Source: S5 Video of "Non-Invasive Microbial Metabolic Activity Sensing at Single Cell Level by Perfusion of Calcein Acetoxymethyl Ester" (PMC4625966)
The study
The authors grow wild-type Corynebacterium glutamicum ATCC 13032 as single-layer microcolonies in microfluidic chambers (1 µm high, 30 °C), constantly perfused with medium containing calcein acetoxymethyl ester (CAM). Esterases inside the cell convert CAM to violet fluorescent calcein. They test whether the signal can report the metabolic activity of single cells under nutrient shifts and antibiotics.

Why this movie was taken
It is one of a set of nutrient-removal experiments (iron chelator, iron, carbon). Cells start in minimal medium CGXII + 4% glucose; at 3.7 h the perfusion is switched to the same medium without the iron chelator protocatechuate (PCA). The label at the top gives the current medium. One panel: phase contrast (grey) with fluorescence in blue, taken to be calcein; brightness depends on CAM uptake and conversion and on any loss of calcein from the cell. The standard imaging interval was 8 min; the printed clock runs from 0.0 to 12.6 h. Scale bar 10 µm.

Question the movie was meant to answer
Does removing PCA change growth, cell shape or calcein fluorescence, in the colony or in single cells?

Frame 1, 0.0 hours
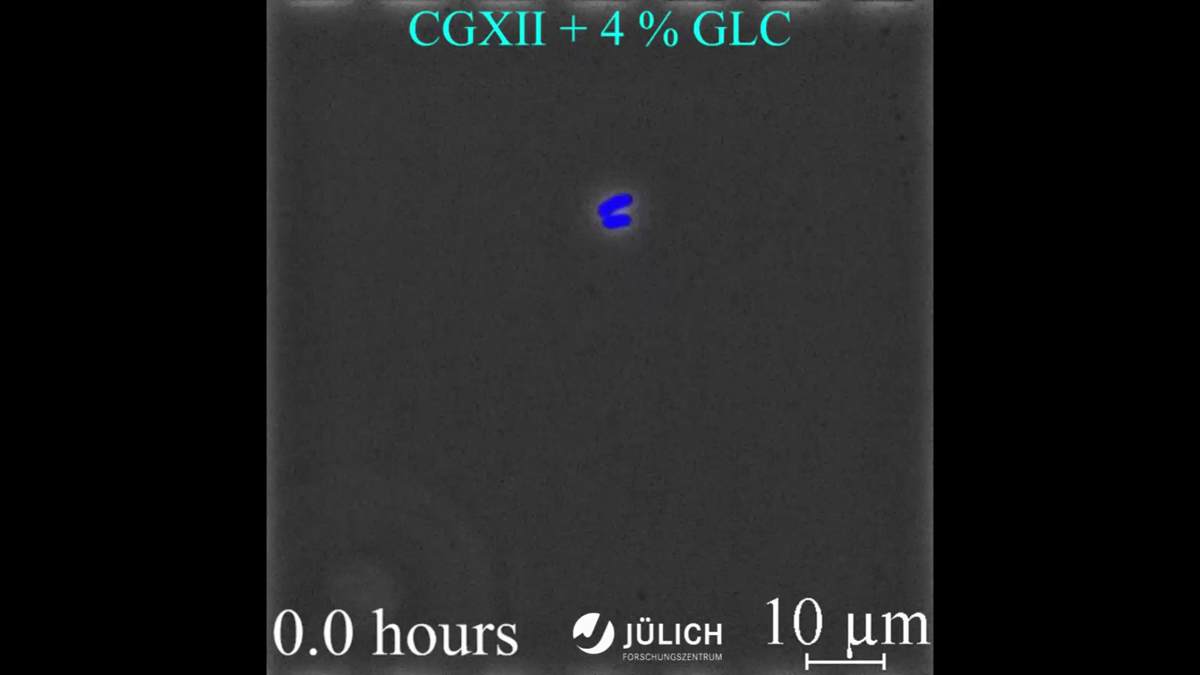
The system is a founder pair of *Corynebacterium glutamicum*, a rod-shaped bacterium that builds new wall at its poles and separates by abrupt "snapping", which often leaves sister cells hinged in a V. Its mycolic-acid envelope restricts what enters. CAM that gets through is cleaved by intracellular esterases to charged, fluorescent calcein, so a cell's signal reflects uptake and cleavage minus export, leakage and dilution by growth. It is therefore only an indirect readout of metabolism.

The experiment will remove PCA while glucose stays abundant. PCA chelates iron and keeps it available. In other work, *C. glutamicum* also consumes PCA alongside glucose and grows faster with it, so slower growth after the switch could reflect iron shortage, loss of a co-substrate, or both. Stored iron might delay any effect.

At present the pair is in complete medium with the chamber otherwise empty. The two rods, roughly 4 µm long, touch near one end and diverge at the other, suggesting sisters from a recent division. Both are filled with calcein, so both already take up and convert CAM and retain the product. The signal looks nearly uniform, possibly display-saturated, so small differences could be hidden. One frame cannot show whether they are growing.

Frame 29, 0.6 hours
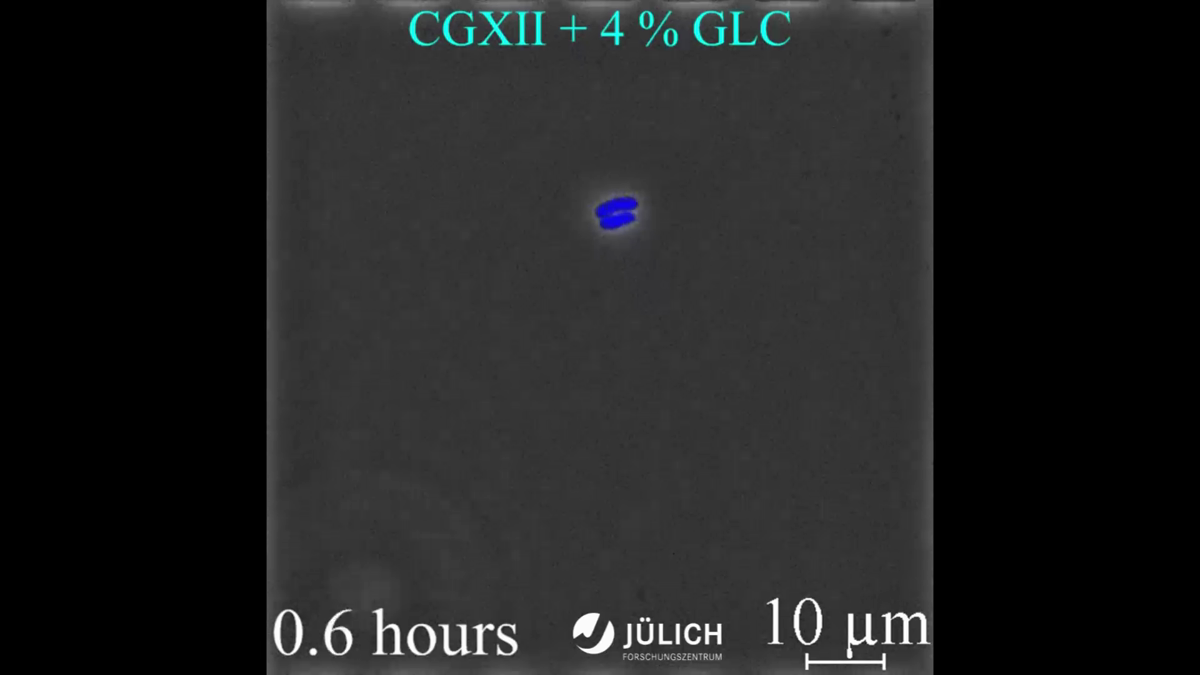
Both founders are growing in complete medium. Each rod has lengthened by roughly an eighth to a fifth without separating into daughters, so the pair is still partway through a cell cycle. New wall is presumably being added at the poles, as is known for this species, but uniform calcein filling cannot show where it is inserted or whether a septum is forming. The rate looks modest for this medium; the cells may still be adapting after loading, though two short rods measured over half an hour are too little to say.

The V has closed gradually, leaving the sisters nearly parallel. Elongation while they remain in contact probably swings them together, with flow or weak adhesion as alternatives.

Calcein stays strong but has already fallen by about 15% in mean brightness, while the pair's summed signal is nearly constant. That is close to what growth alone would do by dilution, so CAM conversion is adding little net calcein here. Near-saturated display at the start means the true fall could be larger.

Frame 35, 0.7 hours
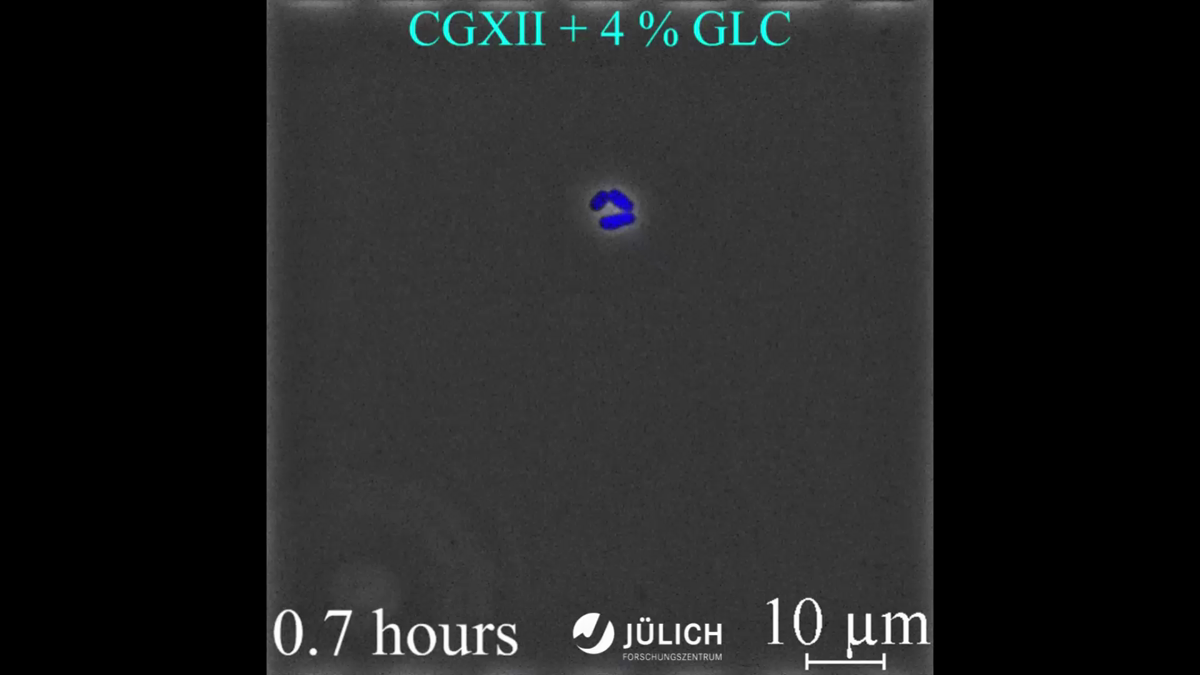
The longer founder has completed division by snapping, while its sister remains a single rod. Its two daughters appear within one imaging step, already bent into a V and joined near the new poles, then hold that angle. A septum must have formed beforehand, so this founder was near the end of its cycle rather than merely partway through, as I implied earlier. In other work on *C. glutamicum*, the outer wall around the finished septum fractures mechanically in about 10 milliseconds (PMC4999543). The notch faces away from the sister, so the wall probably tore there and hinged on the opposite side.

The daughters are unequal, about 3.7 and 3.1 µm, suggesting an off-centre septum, which is common in this species. Together with the sister's delay, this shows that cell-cycle timing already varies before PCA removal.

The longer daughter and the undivided sister stay bright, but the shorter daughter is about a quarter to a third dimmer as soon as it separates. Growth cannot dilute dye that fast, so this daughter probably lost calcein, or received less, at division; a tilt or focus change could mimic it.

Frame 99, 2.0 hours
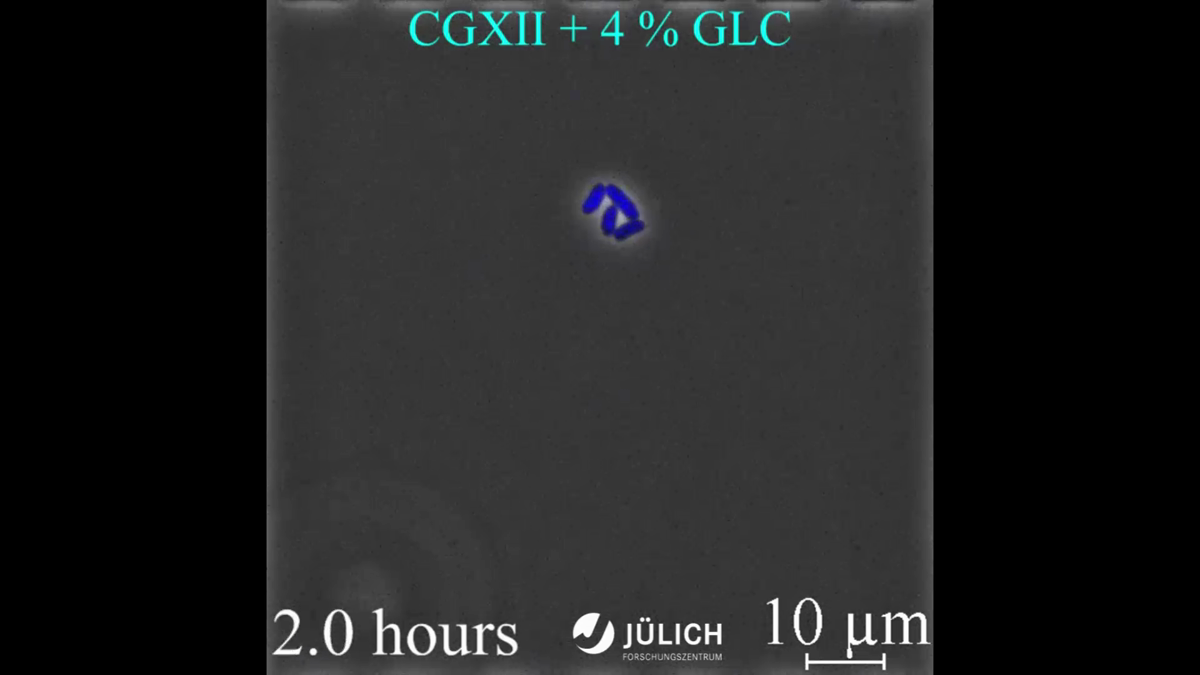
The second founder also divided by snapping, roughly 0.4 h after its sister, making a four-cell microcolony. Its rod is still straight at 1.0 h and is two bent, touching daughters at 1.1 h. No cell divides again, and all four elongate while the hinged pairs hold together. The first founder's longer daughter grew from about 3.7 to 5.8 µm in 1.3 h and its shorter sister from 3.1 to 4.3 µm, so the colony is growing steadily in complete medium. This is the baseline for PCA removal.

The outer daughter of the new pair is dimmer than its sister and remains so. The difference shows before separation: the straight rod at 1.0 h already has one dimmer half, with a sharp step near its middle, though calcein was even along it at 0.8 h. The septum had therefore probably sealed, and one compartment was already losing or gaining dye differently. That cell still elongates, so lower calcein does not mean growth arrest. The dimness of the first founder's shorter daughter disappears by 1.1 h, so such differences can be temporary.

Calcein falls by about a third in the whole colony up to 1.1 h, then levels off as conversion begins to keep pace with growth.

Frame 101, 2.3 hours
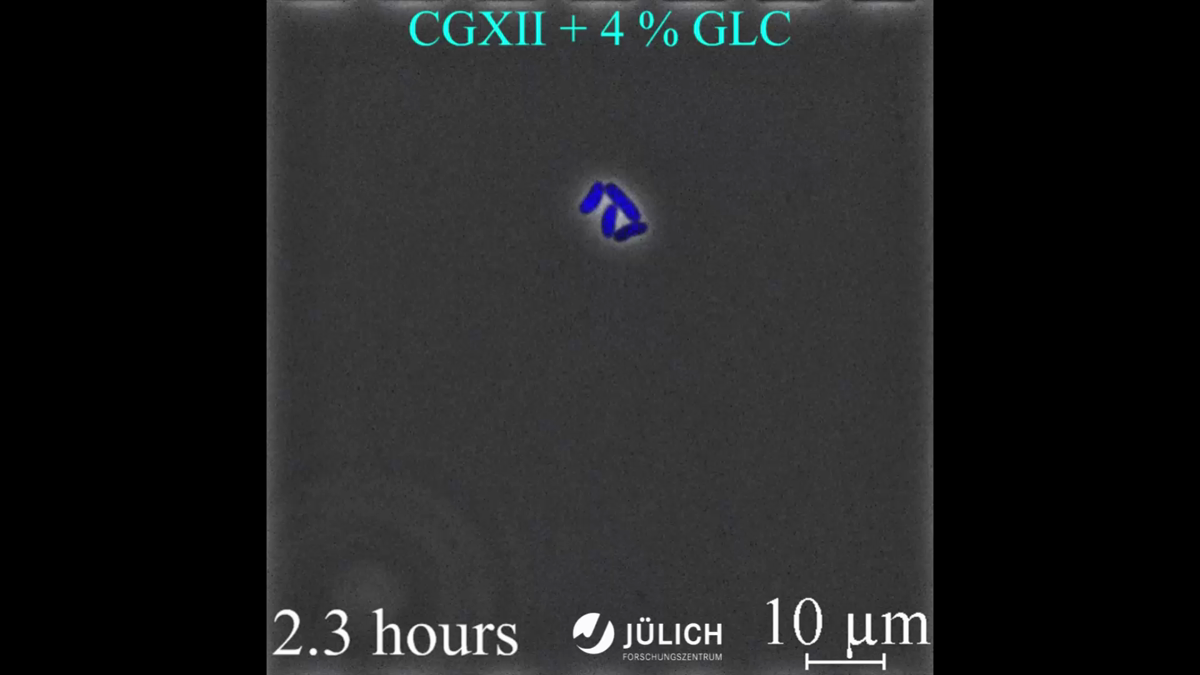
All four *C. glutamicum* cells are still lengthening between divisions in complete medium. Each rod has gained somewhere near a twentieth to an eighth of its length in about 0.3 h, and both V-shaped pairs have spread slightly while staying in contact. The longer daughter of the first founder is now the longest cell, at roughly 6 µm, yet it has not divided 1.6 h after birth.

The cells' combined area implies a doubling time near 2 h since the first division, slower than the roughly 1.3 to 1.7 h reported for batch cultures with PCA (PMC6691914, PMC10128138). Adaptation after loading, CAM exposure or illumination could contribute. Whatever the cause, this modest rate precedes PCA removal and is the proper reference for it.

The outer daughter of the second founder remains dimmer than its sister, with a little over half its calcein signal, and still elongates. Its persistence for more than an hour favours a lasting difference in calcein supply or loss over a brief effect of division.

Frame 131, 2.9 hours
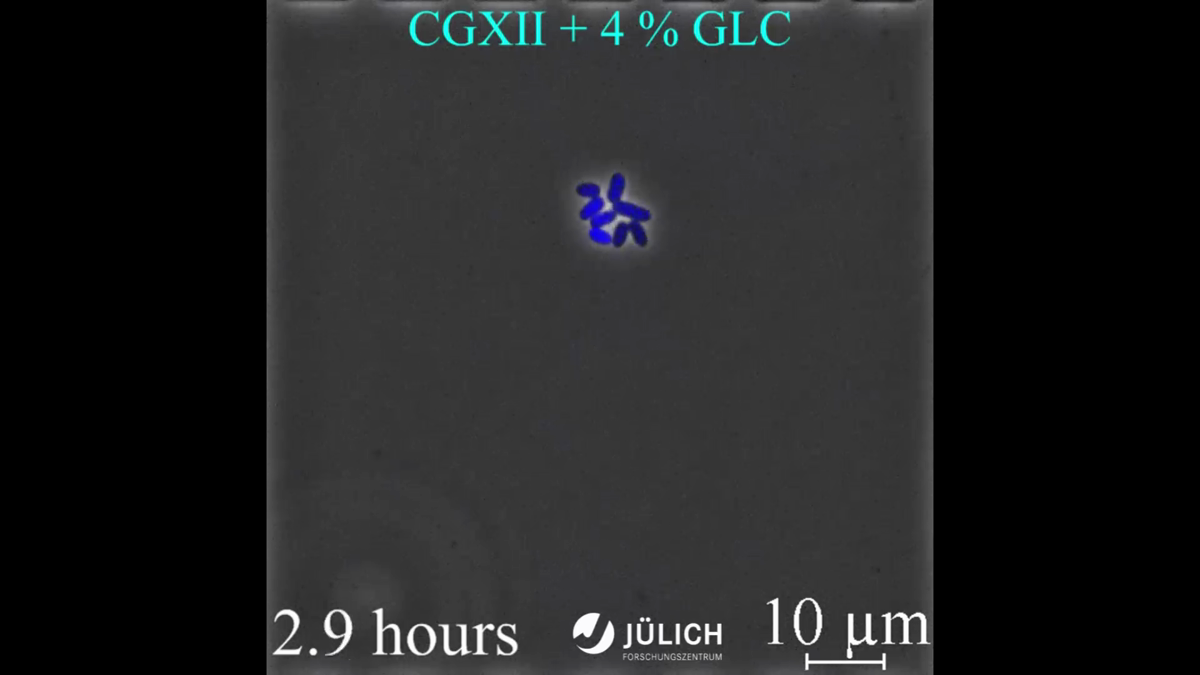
All four *C. glutamicum* cells completed division in complete medium, doubling the colony to eight by a near-synchronous round of snapping. The first founder's shorter daughter divided by 2.5 h. Its longer sister and the dim cell followed by 2.7 h, and the dim cell's brighter sister by 2.8 h. Each mother gave a bent pair within one step, so septa were probably already complete. The rough synchrony reflects recent shared ancestry, and the shorter sister dividing first shows that length alone does not set timing.

Birth-to-division times are about 1.6 to 2.0 h, in line with the rate at which the cells' combined area doubles. This is the pre-switch baseline.

The dim cell divided no later than its brighter sister, and both its daughters are dim, so its low calcein state passed through division without delaying it. The brighter sister produced unequal daughters, the outer one now the brightest in the colony. Calcein therefore varies between sisters before PCA removal, probably through differences in envelope permeability or export, although focus could contribute.

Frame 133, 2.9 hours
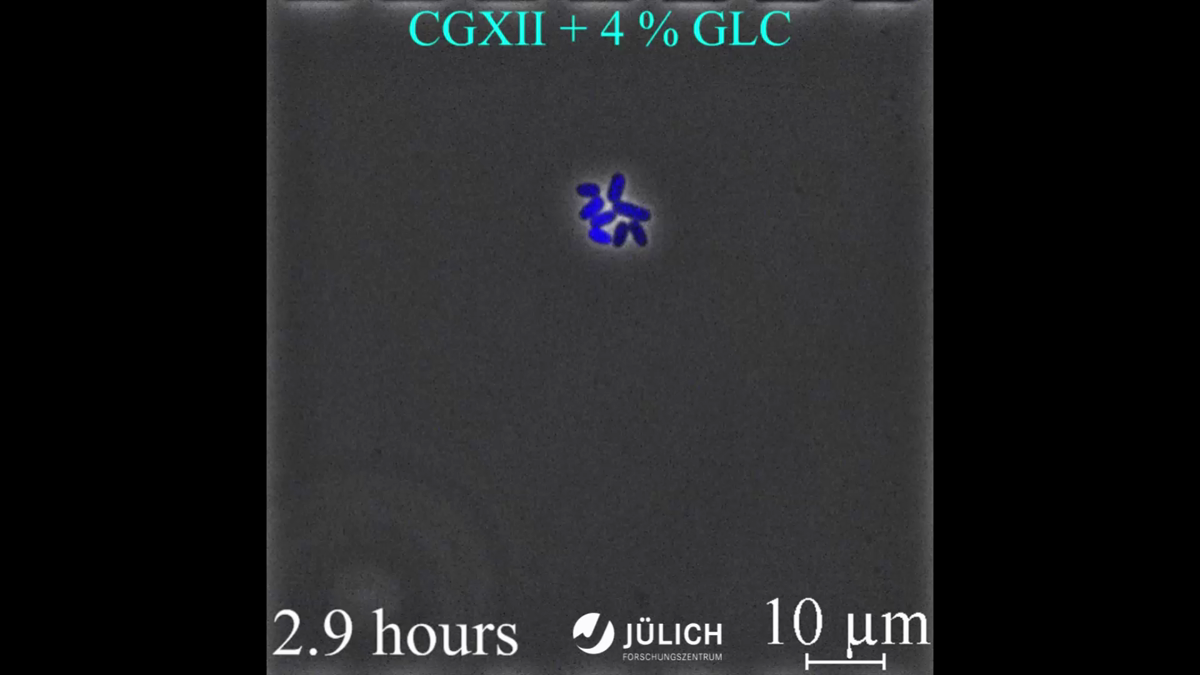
The eight-cell colony shows no visible growth, division or movement here. The printed clock stays at 2.9 h and every cell keeps its length and contacts, so this is effectively the same moment in complete medium. It says nothing about growth rate or the coming loss of PCA.

The sharper rendering does test the calcein differences. The two daughters of the dim cell remain the dimmest, and the outer daughter of its bright sister remains the brightest, so that ranking holds. The dim pair looks slightly darker and grainier than a moment ago, but this comes from video encoding, not from calcein loss. Small brightness shifts after the switch should therefore not be read as metabolic responses unless they persist over several imaging steps.

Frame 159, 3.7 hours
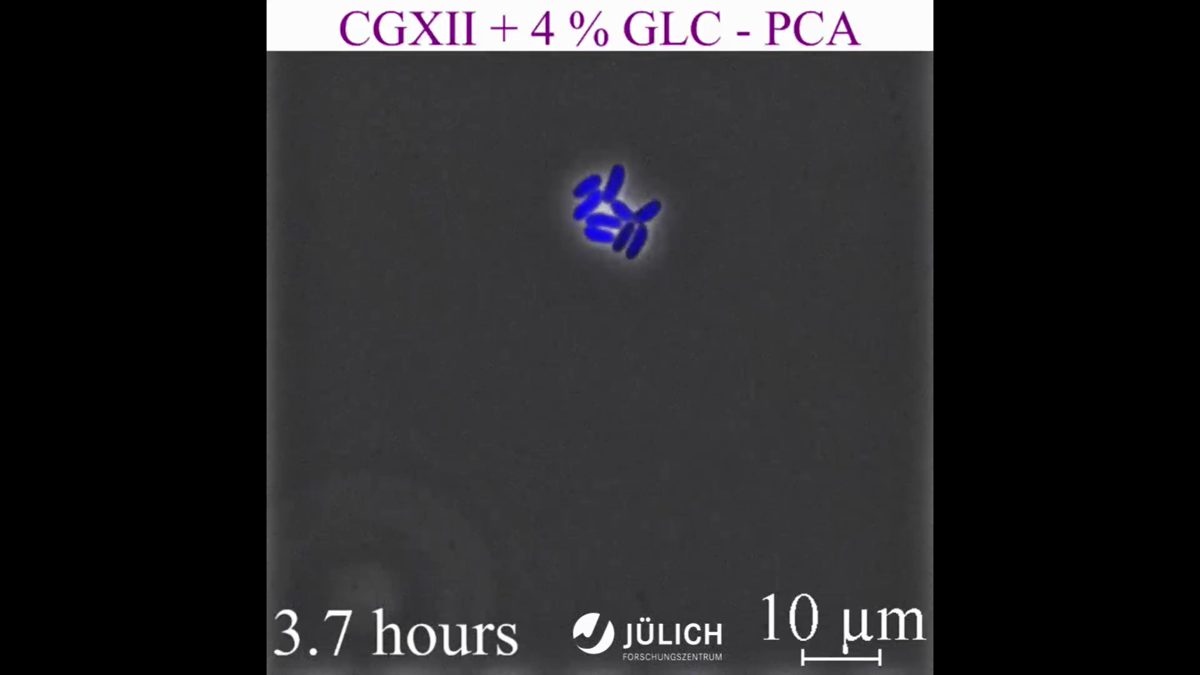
The colony enters PCA-free medium still growing, now with nine *C. glutamicum* cells. The longest rod of the eight-cell stage, about 5 µm, grows to nearly 6 µm, is intact at 3.5 h and has snapped into a bent pair by 3.7 h, when the label first announces PCA removal. Its septum was probably finished in complete medium, so this division is not a response to the switch. It divided about 0.8 to 1.2 h after birth, far sooner than the earlier 1.6 to 2.0 h, perhaps because it inherited the larger share of an unequal division.

Several other rods lengthened by roughly a quarter to two fifths, and three V-shaped pairs have closed toward parallel, probably pushed by elongation in contact. Much of that swing came late, alongside the snapping, which may have jostled neighbours.

Mean calcein has risen by about a fifth since 2.9 h, in the dim lineage as well as the bright one, so net accumulation has outpaced dilution before PCA could have left. The dim lineage remains dimmest and the bright pair brightest. This rising state is the baseline for judging PCA loss, with no response yet distinguishable.

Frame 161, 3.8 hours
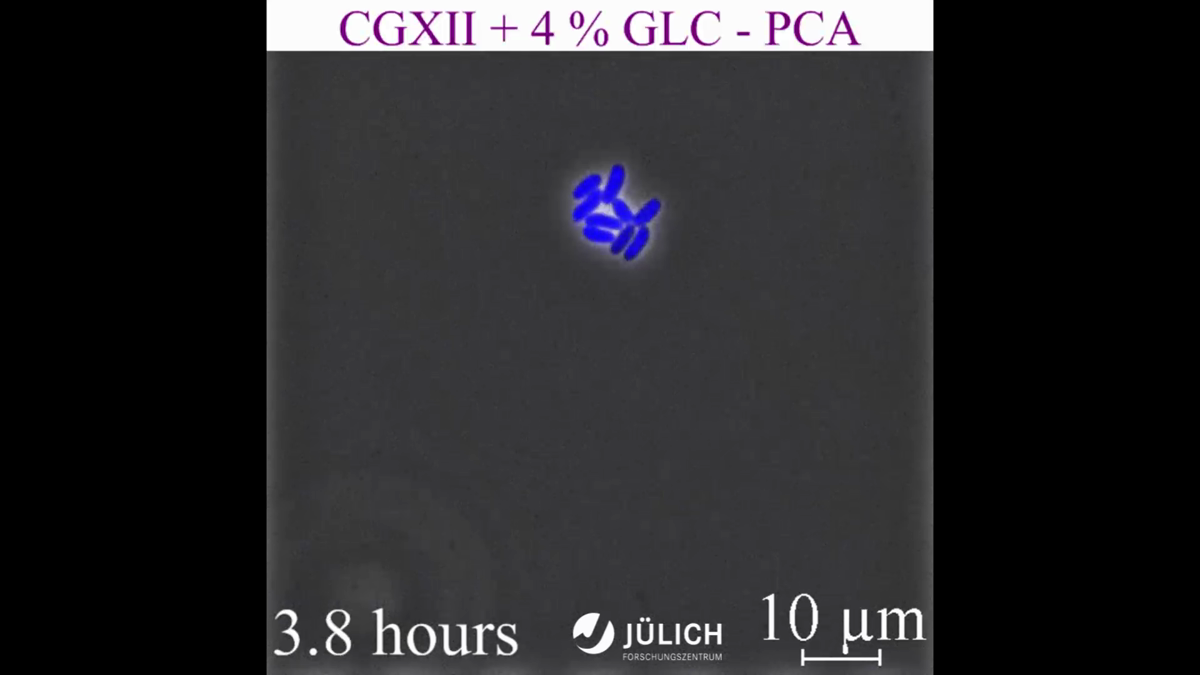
All nine *C. glutamicum* cells show a stronger calcein signal at the first step after PCA removal, without dividing or visibly elongating. The mean rises by more than a third. The two previously dim cells gain about 75 to 80% and come within a quarter or so of the brightest cells, whose own gains are hidden by display saturation.

A rise shared by both lineages within about 0.1 h suggests a common cause rather than a division event or altered gene expression, and iron shortage seems too early, given likely stores. Companion colonies of this study show a similar jump when switched to iron-free or carbon-free medium, and one jumps again when complete medium returns. The rise is therefore probably caused by the medium exchange itself, most simply a fresh CAM supply, rather than by losing PCA. The cells' phase image stays equally sharp, so a focus change is unlikely, though brighter illumination is not excluded.

The rise therefore does not show faster metabolism. The dim lineage's near recovery suggests that when CAM is plentiful its esterases can still fill the cell.

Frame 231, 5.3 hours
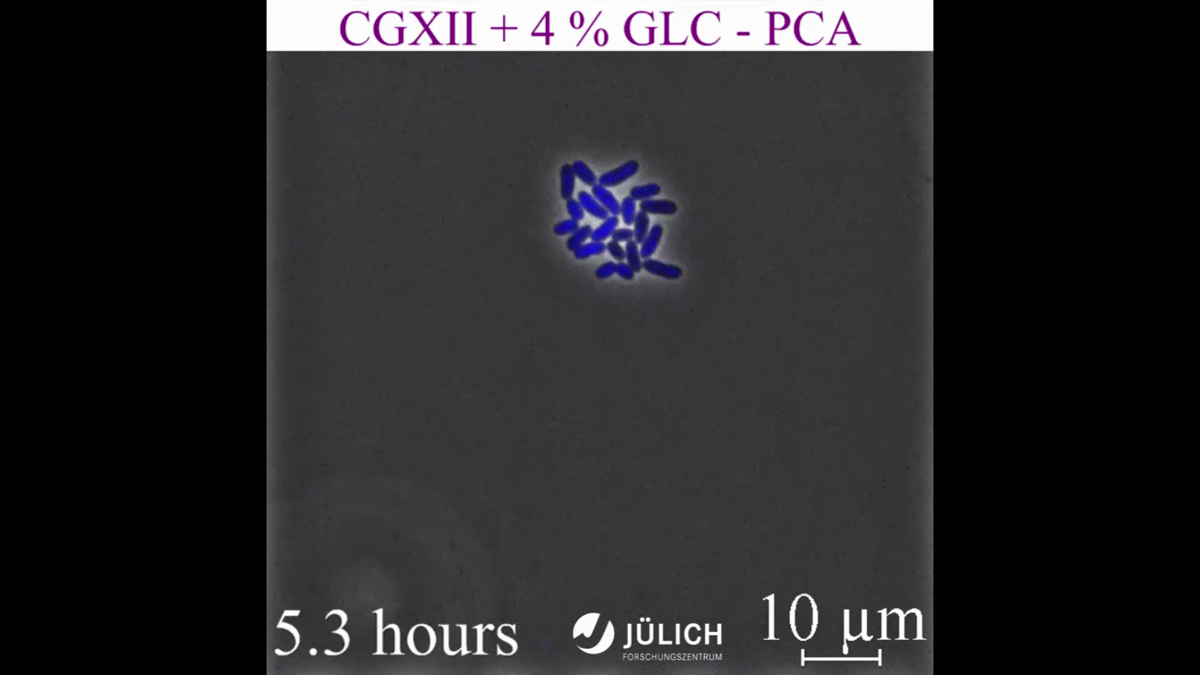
The colony keeps growing and dividing without PCA, while the cells' calcein falls. Nine *C. glutamicum* cells become roughly 21 in 1.6 h through repeated snapping. Their combined area doubles once, about 1.6 h per doubling and no slower than before the switch; cell number rises a little faster because several short daughters are produced. Rods remain straight, without filaments or visible lysis, so stored iron and glucose probably still support growth.

The calcein rise at the switch was transient. By 4.1 h the dim lineage and the cell touching it are clearly dimmer; the decline then spreads through the colony and persists, leaving the mean at less than half its peak. Dilution is not enough to explain this: between 3.9 and 4.9 h the colony's summed calcein falls by about 30% while cell area rises by more than half. Cells therefore lose dye, by export, leakage or bleaching, faster than conversion replaces it, as a burst of CAM delivered at the exchange might do once spent. Dimming need not mean slower metabolism.

Cells on the side away from the dim lineage stay about 1.4-fold brighter, and central cells are also somewhat brighter than outer ones, arguing against CAM depletion inside the colony; lineage, or light from neighbours, could explain the pattern.

